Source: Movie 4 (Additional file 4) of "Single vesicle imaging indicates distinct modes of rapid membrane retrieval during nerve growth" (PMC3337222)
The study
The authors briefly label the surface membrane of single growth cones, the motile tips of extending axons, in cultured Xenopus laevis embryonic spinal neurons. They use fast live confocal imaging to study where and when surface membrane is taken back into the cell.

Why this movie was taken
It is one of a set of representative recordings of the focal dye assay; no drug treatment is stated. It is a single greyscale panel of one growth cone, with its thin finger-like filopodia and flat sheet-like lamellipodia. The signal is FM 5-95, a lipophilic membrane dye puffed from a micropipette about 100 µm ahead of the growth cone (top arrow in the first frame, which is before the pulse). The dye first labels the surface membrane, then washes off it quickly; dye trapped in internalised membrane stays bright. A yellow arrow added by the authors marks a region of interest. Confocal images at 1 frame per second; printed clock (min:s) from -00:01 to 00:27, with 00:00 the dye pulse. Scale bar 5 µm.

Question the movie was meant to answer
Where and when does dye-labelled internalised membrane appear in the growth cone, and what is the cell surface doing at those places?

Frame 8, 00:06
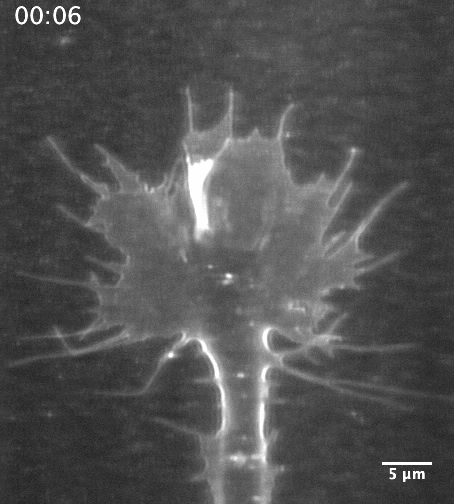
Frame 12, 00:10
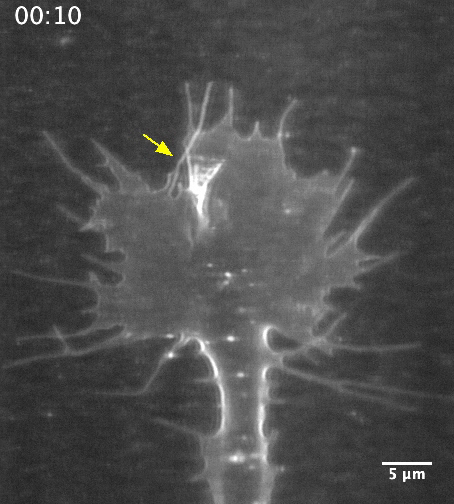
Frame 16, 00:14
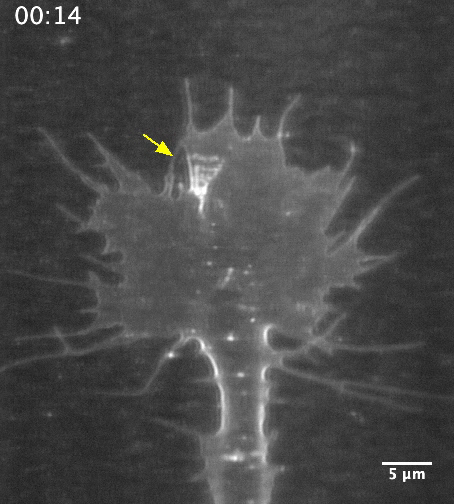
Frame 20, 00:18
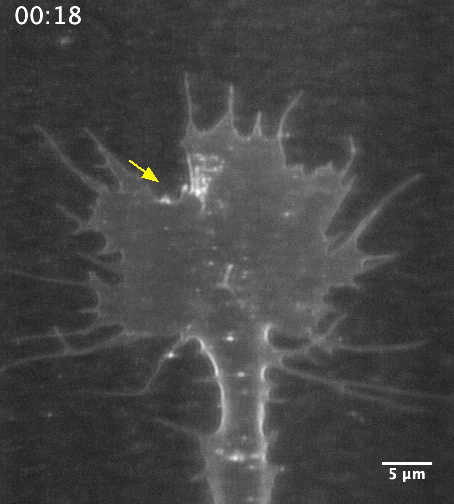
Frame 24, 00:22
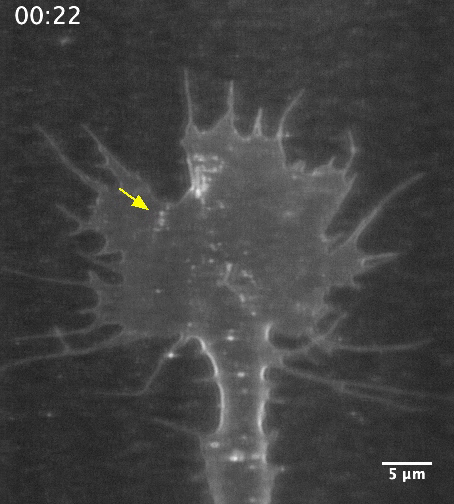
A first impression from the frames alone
A radial fold comes apart into a ladder of transverse strands, roughly evenly spaced, that then bead. In the frames the fold starts as a solid radial bar, opens into a funnel (00:06–00:08), then resolves into a triangular patch with several strands running across it (00:09–00:14), at right angles to the original fold. The strands are spaced by something under 1 µm. They later break into segments and beads that persist to 00:27. A fold that simply relaxed would be expected to flatten smoothly, as the neighbouring folds do. Transverse strands with a preferred spacing suggest buckling, pinching between two arms, or tubules drawn out as the two membrane walls separate (inference). If each rung later breaks up, one ruffle could yield many carriers at once instead of one macropinosome. Line-scan stretching of puncta in the same direction could exaggerate the strands.

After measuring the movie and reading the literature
Opening membrane fold leaves stationary cross-rows of dye
In one nerve growth tip, a bright membrane fold opened out and left a few stationary cross-rows of dye about 1 µm apart, probably the many small vesicles the authors already report along such folds, with the straight ladder look possibly shaped by blur along the microscope's scan line.

A growth cone carries radial folds of surface membrane that fill brightly with dye. In this one cell the largest fold opens into a funnel within nine seconds and leaves a triangular patch crossed by bright strands. The strands are there: along one strip they lie at y=158, 169, 178 and 188, about 1 µm apart. The two best-followed ones shift by no more than a pixel to the end.

What the movie cannot settle comes first. Nothing here tests whether the strands are sealed, whether they are tubules or rows of vesicles, or what makes them. Dye loss gives a split answer: the front rung holds its contrast against nearby surface, but the next two lose about half.

Other parts of the first reading also shrink. The patch is a mesh with radial strands. Even spacing rests on three intervals and a weak autocorrelation. The bar was saturated until the strands appeared, so their birth is not seen. The front strand already has two maxima early, so beading sharpens rather than begins.

Does the pattern repeat? Of five folds looked at closely in three movies, it is clear in two (this one and Movie 1 R2), seen by eye only in one (Movie 2), and absent in two.

Does the microscope make it? The paper used an LSM 5LIVE, and puncta here are 1.26 times wider along x. In Movie 1's left cell, background streaks suggest the image was turned by about 30 degrees; rungs at the ends of R2 lie at 30-34 degrees, nearer that axis than the fold's perpendicular at 43. A fold nearly parallel to it has no cross-rungs. Against a blur-only account, simulated puncta with the measured blur reach this order in 4% of runs, rungs tilt both ways, a wider R2 zone lies at -15 degrees, and Movie 1's middle cell fits neither axis. Yet a neighbouring hot-spot reaches similar order, so order alone is not special.

The likeliest account is ordinary for this paper: a dorsal-ridge hot-spot leaving many small vesicles or short tubules, joined visually by blur. The authors report vesicles at 27 of 31 ridges, arrow a ladder-like row in Figure 2A R2, and print this mesh uncommented in Figure 4A. Several carriers from one ruffle are known (PMC8355319). Only the transverse arrangement remains as new, with its mechanism untested. Imaging a fold with the scan axis at 45 degrees, plus an impermeant quencher, would decide.

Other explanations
1. Transverse tubules or wrinkles formed as the two walls separate, then pearling (about 22%). For: strands lie along the direction the right wall swung (f8-f9); order exceeds simulated blur; R2 rungs join two rails. Against: R2 end-zone rungs sit 9-13 deg off the fold perpendicular and closer to the streak axis; no rungs in 2 of 5 folds; maxima already present at f13-f15.
2. Open micro-folds of the surface, unmasked when saturation ended (about 15%). For: heavy clipping until about f15; rungs 169 and 179 fade; surface still carries dye. Against: the front rung does not fade relative to the anterior surface; f2 shows radial strands only, though partly clipped.
3. Pure scan or compression artefact (about 3%). Against: rungs tilt and stay at fixed places for 17 s. However, the neighbouring hot-spot puncta also reach coherence 0.40-0.44 at 11-38 deg, so orientation coherence alone does not single out the ladder.

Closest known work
Nearest: PMC3337222 (source, opened): same folds, dye and break-up into many vesicles. Left as new is only the transverse arrangement after a fold opens, clear in 2 of 5 folds.
PMC8355319 (opened, keyword passages): a single ruffle area frequently makes multiple macropinosomes, so several carriers from one ruffle is known; no ladder in the passages read.
PMC3753550 (opened, keyword passages): Drosophila surface flattening by dynamin-dependent tubular endocytosis; different cell, no ladder in one fold in the passages read.
PMC4490354 (opened, keyword passages): excess membrane stored in reservoirs or tubules after stretch release; supports a passive mechanical rival, different setting.
PMC8203412 (abstract only): some premacropinosomes become long tubules.

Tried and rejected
Preferred spacing by autocorrelation: weak, not accepted. Half-maximum widths of puncta: unreliable when crowded, replaced by Gaussian fits. Movie 2 cross-bar angle: 38 and 62 deg at coherence 0.08-0.10, no usable angle. Single-frame noise as a scan-axis marker: no clear axis, so the axis rests on streaks in mean background. Movie 1 middle cell: supports neither axis. Movie 1 right cell: the crop missed a clear ridge, not counted. Dye loss as a seal test: one rung holds, two fade, so no verdict. Movie 10: no ridge.

